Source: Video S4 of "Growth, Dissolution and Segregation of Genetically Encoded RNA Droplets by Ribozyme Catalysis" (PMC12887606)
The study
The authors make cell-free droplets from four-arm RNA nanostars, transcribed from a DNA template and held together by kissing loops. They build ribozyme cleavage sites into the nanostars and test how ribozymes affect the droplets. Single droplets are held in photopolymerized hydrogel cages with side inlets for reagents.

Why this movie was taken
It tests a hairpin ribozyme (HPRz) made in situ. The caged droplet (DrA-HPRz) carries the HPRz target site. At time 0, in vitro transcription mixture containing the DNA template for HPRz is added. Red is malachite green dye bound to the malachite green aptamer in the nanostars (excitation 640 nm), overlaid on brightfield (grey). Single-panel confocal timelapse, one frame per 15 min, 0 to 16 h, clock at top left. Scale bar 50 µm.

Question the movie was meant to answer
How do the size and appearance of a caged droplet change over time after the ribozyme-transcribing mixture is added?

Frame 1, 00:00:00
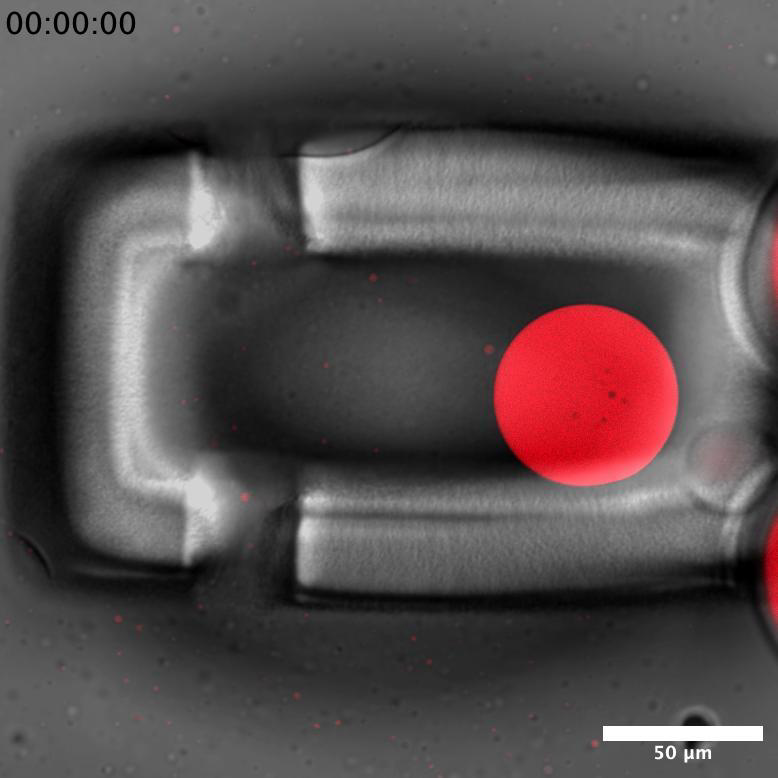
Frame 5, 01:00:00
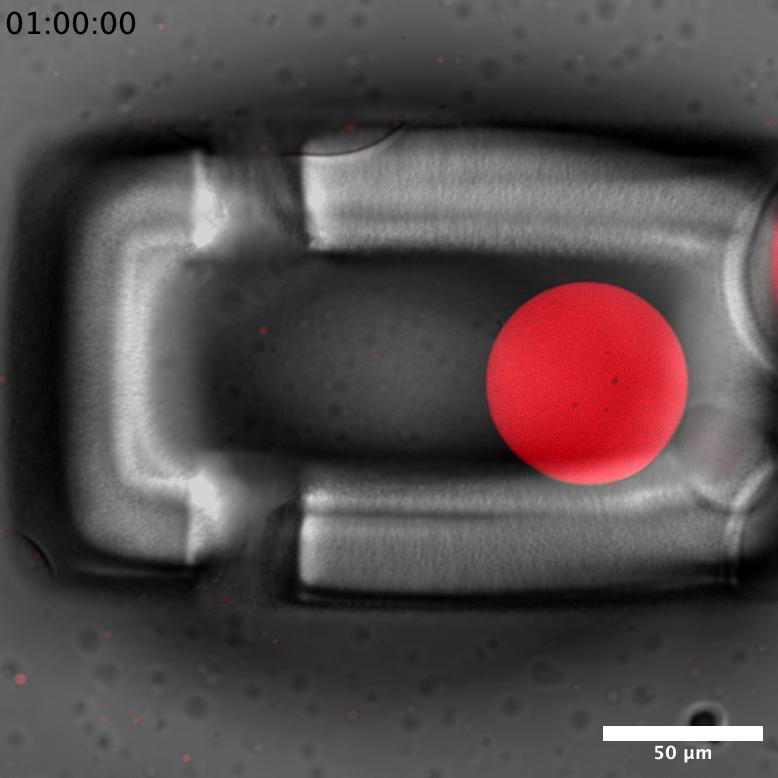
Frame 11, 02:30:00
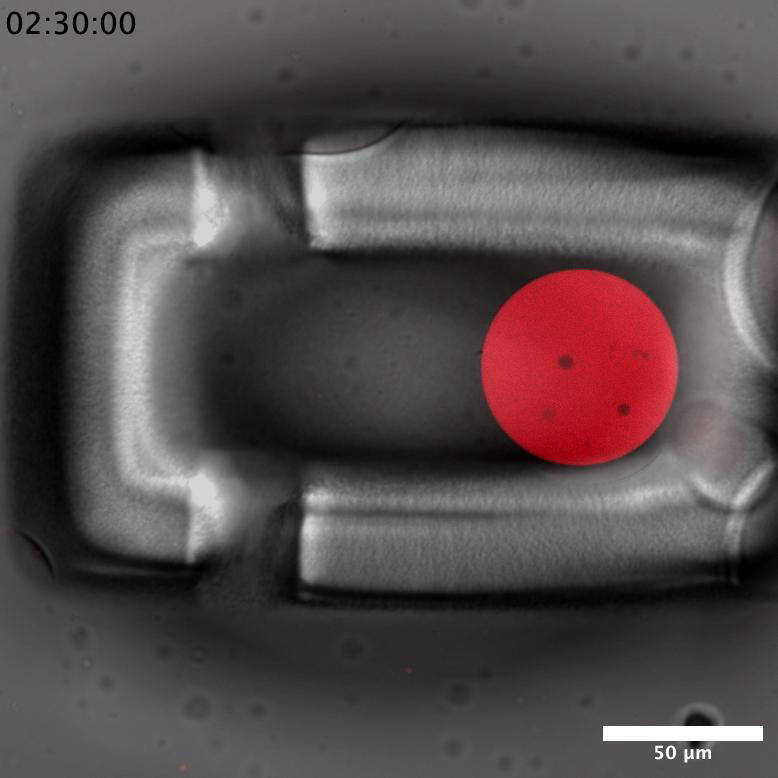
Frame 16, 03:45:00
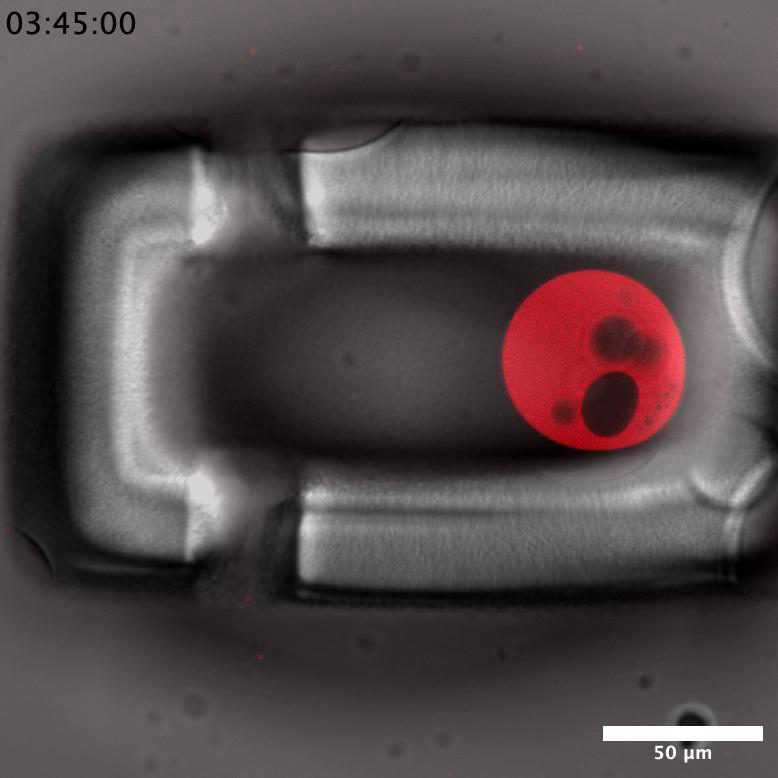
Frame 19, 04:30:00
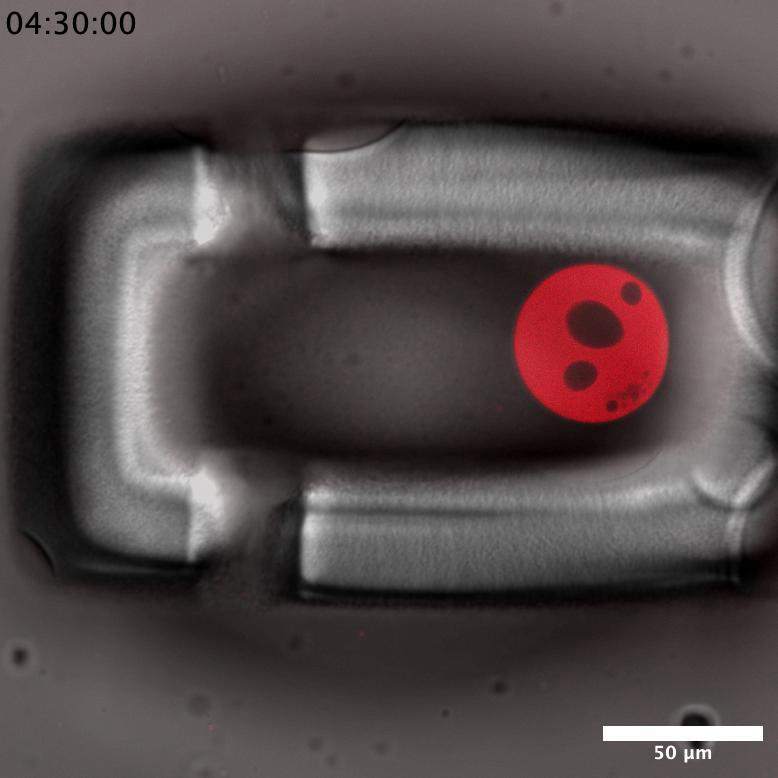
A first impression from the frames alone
The droplet is fed before it is dismantled: immediate growth, early plateau and healing of old pockets. The frames show growth from about 57 µm already in the first 15 minutes. Growth slows by about 01:15 and plateaus near 63-64 µm. Over the same period the dark pockets present at the start fade and are nearly gone by 02:00; new ones open later at different sites. The summed aptamer signal rises, so pure water uptake is unlikely. It is known that transcription mix can feed any template left in such droplets. I infer that the droplet carries its own template, and that new nanostars condense partly inside it and fill the old pockets. Two cheaper explanations remain. Malachite green arriving with the mix could load empty aptamers, or NTPs could bind Mg2+ and loosen the kissing loops.

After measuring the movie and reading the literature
RNA droplet grows before its ribozyme dissolves it
After transcription mix is added, the caged RNA droplet grows for about 90 minutes before it shrinks, which the authors already report; in this one droplet a few dark specks also move apart about as much as the droplet widens, which fits expansion throughout its volume but does not show whether new RNA or swelling causes it.

The decisive tests are missing: nothing here removes the droplet's template, omits only the polymerase, or shows where new RNA appears. The cause of growth is therefore inferred.

These droplets are condensed RNA made from DNA templates, so fresh transcription mix may restart production of the droplet's own RNA. The growth is real: diameter rises from 57.6 to 64.2 µm by 01:30, then falls. The droplet becomes about 10% dimmer per pixel while volume rises 36%, so estimated total signal rises about 22%; pure water uptake would have dimmed it by about 27%. The images are display-scaled, so this is an estimate, and the steady dimming shows that some dilution is likely.

Both the growth and its explanation are in the source paper: text and captions say in-situ droplets first grew because encapsulated template makes new nanostars, and Fig 3e plots this curve. Growth occurs in 2 of 2 in-situ movies opened and not with ready-made hairpin ribozyme in S3. Buffer controls with NTPs and magnesium stay flat. Against a clean split, Fig S8b shows a slight early rise with ready-made ribozyme. S2 shows that cleavage can swell a droplet, though with falling total signal. Dye loading is seen as a brightness jump in S1; it could add signal but not size.

'Healing of old pockets' is not established. The specks leave the image by 02:00 and new ones open elsewhere, but while one fades another sharpens, and one disappears between two frames with its contrast undiminished. Motion out of the focal plane is the simpler account.

The specks do spread. At 01:15 all 10 of 10 pairs are wider, and four specks give a scale of 1.111±0.017 against a radius ratio of 1.108; uniform dilation misfits by 0.49 px and a pure outer shell by 2.41 px. Frames 4-7 favour dilation. Frame 3 favours no spreading and frame 2 does not decide; the faint fifth speck departs from the fit (1.154 with it included), and setting it aside was post hoc. So expansion through the volume is supported in one droplet, with the rim perhaps leading. Interior synthesis and swelling predict the same pattern. No other movie had usable specks, and red droplets outside can also feed the surface.

Interior synthesis is known in active coacervates, and outward flow from RNA production in nucleoli. The finding as written is the authors' own; the spreading of specks is a small, single-droplet addition. Labelled nucleotides and z-stacks, with and without polymerase, would decide.

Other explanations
1. Surface accretion or fusion of bulk-made nanostars only (about 20%). For: bulk droplets early, fusion in S5, specks lagging the radius in frames 2-3 (frame 3 fits scale 1 better). Against: frames 4-7 fit dilation better than scale 1.

2. Swelling from NTP/Mg2+ or early cleavage (about 20% as the main cause, likely as a part). For: mean falls; it would spread the specks too; S2 shows ribozyme-driven swelling (diameter 198.7 to 226.4 px, mean 220 to 128, volume x mean about 0.86); slight early rise with ready-made HPRz in Fig S8b. Against: volume x mean rises here; S3 shrinks; buffer controls stay flat.

3. Malachite green loading (about 25% as a contributor to signal). For: S1 mean jumps 170 to 225 in its first interval. Against as a cause of size: buffer controls stay flat; the mean here only falls.

4. Focal-plane shift mimicking growth (under 5%): specks move apart and the area matches Fig 3e. Focal or out-of-plane motion as the reason the specks vanish: about 60%, against true filling.

5. Flow or drift inside the droplet producing the spreading (about 20%). For: clear rotation and drift after frame 6, fifth speck off the fit. Against: four specks fit one scale to 0.4-0.8 px in frames 4-6.

6. Specks are DNA-rich or other inclusions, not vacuoles: 1-3 µm DNA hotspots are reported. Not excluded.

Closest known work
PMC12887606 (source, opened): nearest. Same growth and same template explanation. Left over: only the spreading of specks in one droplet.

PMC13680278 (opened in passages): same group; template encapsulated, 1-3 µm DNA hotspots, no FRAP recovery in 10 min, transcription-driven growth. Vacuoles there come from mutant nanostars; no speck-spreading test in the passages read.

PMC8217494 (opened in passages): active coacervates growing by enzymatic synthesis inside the droplet; different chemistry, inferred from growth laws.

PMC11089468 (opened in passages): nucleolar RNA production drives outward flow, shown in cells by pulse-chase; same physical idea.

PMC10275875 (opened in passages): enzyme-driven vacuoles in DNA nanostar droplets; bears on the later pockets.

PMC11567899 (opened in passages): co-transcriptional growth and plateau of such nanostar condensates; no interior tracers in the passages read.

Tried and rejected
Repeated frames: none in frames 1-38, as far as the printed output goes. Saturation: about 4% of core pixels in frame 1, zero to two decimals from frame 4, so frame 1 signal is slightly understated and the rise slightly overstated. Green and blue overlay channels: specks too faint, blue appears contaminated by the red lookup colour, so they cannot separate filling from focal motion. S2 and S5 searched for specks as a control for the spreading measure: none usable, so that measure has no independent positive or negative control. Tracks after frame 7 not fitted (too few specks). S1's caption does not say buffer was added at time 0; the stated buffer controls are in Figs 3c and S8.

